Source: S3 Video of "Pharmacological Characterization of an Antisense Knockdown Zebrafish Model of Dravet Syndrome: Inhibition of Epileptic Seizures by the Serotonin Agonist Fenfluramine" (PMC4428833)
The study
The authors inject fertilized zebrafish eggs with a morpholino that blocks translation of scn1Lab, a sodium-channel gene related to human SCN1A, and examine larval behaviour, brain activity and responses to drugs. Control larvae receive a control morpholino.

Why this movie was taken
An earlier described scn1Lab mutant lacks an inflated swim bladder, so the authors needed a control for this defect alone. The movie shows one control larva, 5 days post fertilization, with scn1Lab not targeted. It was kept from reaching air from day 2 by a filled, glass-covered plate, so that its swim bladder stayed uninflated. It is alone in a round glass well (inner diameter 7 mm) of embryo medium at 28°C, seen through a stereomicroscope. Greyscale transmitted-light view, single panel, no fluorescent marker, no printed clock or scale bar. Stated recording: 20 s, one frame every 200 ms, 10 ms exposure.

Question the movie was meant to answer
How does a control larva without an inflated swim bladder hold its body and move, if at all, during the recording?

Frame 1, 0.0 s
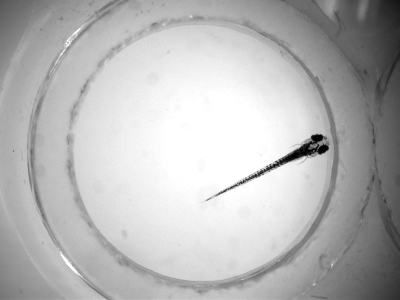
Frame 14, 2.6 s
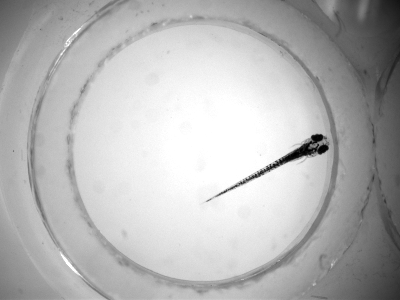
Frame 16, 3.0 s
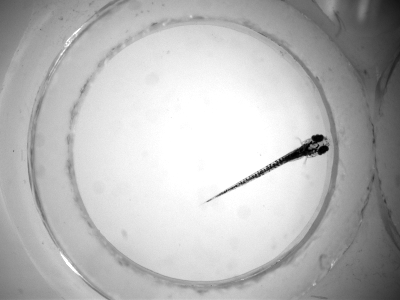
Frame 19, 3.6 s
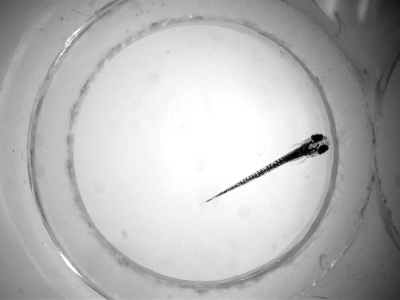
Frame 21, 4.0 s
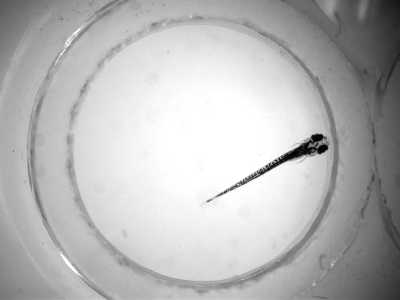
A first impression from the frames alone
Sawtooth posture cycle: slow roll, abrupt righting, repeated about fifteen times at a fairly steady interval. Seen: the back leans gradually, separating the stripes, then returns within one or two frames. The noted returns (0.6, 1.8, 3.0, 4.8, 6.4, 7.8, 9.0, 10.2, 11.6, 13.2, 14.2, 15.6, 17.2, 18.8, 20.0 s) are 1.0 to 1.8 s apart, mean about 1.4 s. The lean reached before a return ranges from barely visible (17.2 s) to very wide (18.8 s). Inference: a fixed tilt threshold should give similar tilts and variable timing, whereas here timing looks steadier than tilt. An internal fin rhythm, or a rhythm only modulated by utricular input, may drive the righting. A tilt-velocity trigger is not excluded. The background gives no reason to expect a near-periodic posture cycle in a larva that merely lacks bladder gas.

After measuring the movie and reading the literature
Grounded larva keeps toppling and flicking itself upright
A zebrafish larva with no gas in its swim bladder tipped slowly to one side and snapped upright 15 times in 20 seconds, usually with its pectoral fins swung out, and what sets the timing remains open.

The trigger of these movements could not be tested here: it needs fast filming, fin removal, oxygen control or larvae without utricular otoliths. What can be said is narrower.

A larva without bladder gas has no float to hold its back up. In this movie it leans slowly to one side, then snaps back, mostly within one 200 ms frame, 15 times in 20 s. The first reader saw this correctly: stripe width and eye position trace the same sawtooth, and the plate does not move. The pectoral fins are visibly swung out at about 10 of 15 returns, and before the return is complete in only about four, most clearly frame 24. That fins cause the righting is therefore likely but inferred.

The reader's main argument was that timing is steadier than tilt. Intervals run 1.0-1.8 s, CV 0.165; the tilt proxy before return has CV 0.22. But another baseline gives 0.14, and bootstrap support is only 0.91, so this argument does not stand alone. A frame-by-frame comparison does favour time since the last return over tilt (AIC 47 against 63, 14 events). It has weaknesses: events were picked from the tilt trace, and each return resets both variables. Four of 15 returns came at low tilt, but two coincide with eye saccades, leaving two clean cases. The autocorrelation shows no sharp rhythm, and correlations between starting tilt, duration and final tilt are not significant. A strict tilt threshold fits badly; a noisy threshold with a refractory period remains possible, and so does respiratory fin beating.

S4, the only other uninflated control, shows 13 partial rightings, mean 0.87 s, while lying further over. After a swim the cycle stops; three twitches follow at nearly constant tail width, then about 2 s of quiet. The twitches speak against a tilt trigger and the stopping against a fixed clock. Absence in inflated controls is not shown: S5 had no fin cycle in one stretch viewed, though its stripes drifted until a tail bout, its measurement failed, and S1, S2 and S6 were not measured.

The paper reports only 'transient loss of posture' and 'subtle movements'; Fig 2 plots total movement. The nearest work shows that larvae right themselves in roll by a gas-dependent body bend, that fins help somewhat, and that acutely deflated larvae mostly fail within 4 s. Another review holds that larval fins serve respiration rather than stability. What is left is a modest new case: repeated spontaneous righting in two never-inflated larvae, cause and trigger unproven.

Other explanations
1. Noisy tilt threshold plus refractory period: returns in 0 of 36 frames below 0.4 and 7 of 14 above 0.8. Against: AIC, low-tilt returns, delay at greatest lean. About 0.3; a strict threshold about 0.05.
2. Tilt velocity: many ramps end fast, but 3 (frames 24, 86, 94) end on plateaus and velocity adds nothing. About 0.1; undecidable at 5 frames/s.
3. Respiratory fin beating that rights the fish by accident: larval fin beats are ascribed to skin respiration. Oxygen unknown, nothing here against it. About 0.2; compatible with time-dominated triggering.
4. Gaze-linked bouts: 2 of 15 returns coincide with obvious saccades. Likely for those two, about 0.05 for the series.
5. Passive rocking or contact with the wall: fins not visible at about 5 of 15 returns. The abrupt, one-sided resets speak against it. About 0.1.
6. Imaging artefact: excluded.

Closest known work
Nearest, opened at passages: PMC10006170 (Sugioka 2023). Roll-tilted larvae right themselves by a body bend that needs bladder gas; rhythmic pectoral fin movements were often seen during recovery and fin removal weakened it; acutely deflated larvae mostly failed to right within 4 s. Left as new: spontaneous, repeated righting in a never-inflated larva at rest, and its intervals.
PMC4097112 (Hale 2014, opened at passages): fin bouts near 28 Hz, fin-only bouts uncommon, fins thought respiratory, finless larvae stable in roll while swimming. Differs: not toppling at rest.
Abstracts only: PMC6783269 (fin-body synergy in climbing needs vestibular sense), PMC10849565 (sinking larvae swim or climb more), PMC13678715 (bouts correct pitch drift), PMC5608914 (saccade pacemaker). None describes this roll cycle in its abstract.

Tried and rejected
Stage drift, duplicate frames: rejected. Automated eye angles swapped objects and were discarded; saccades judged by eye. Fin-box trace contaminated by body tilt, unused. S5 width measurement failed. First calculation crashed. Autocorrelation showed no strong S3 rhythm. CV contrast is baseline-dependent. Correlations of start tilt, duration and final tilt were not significant.

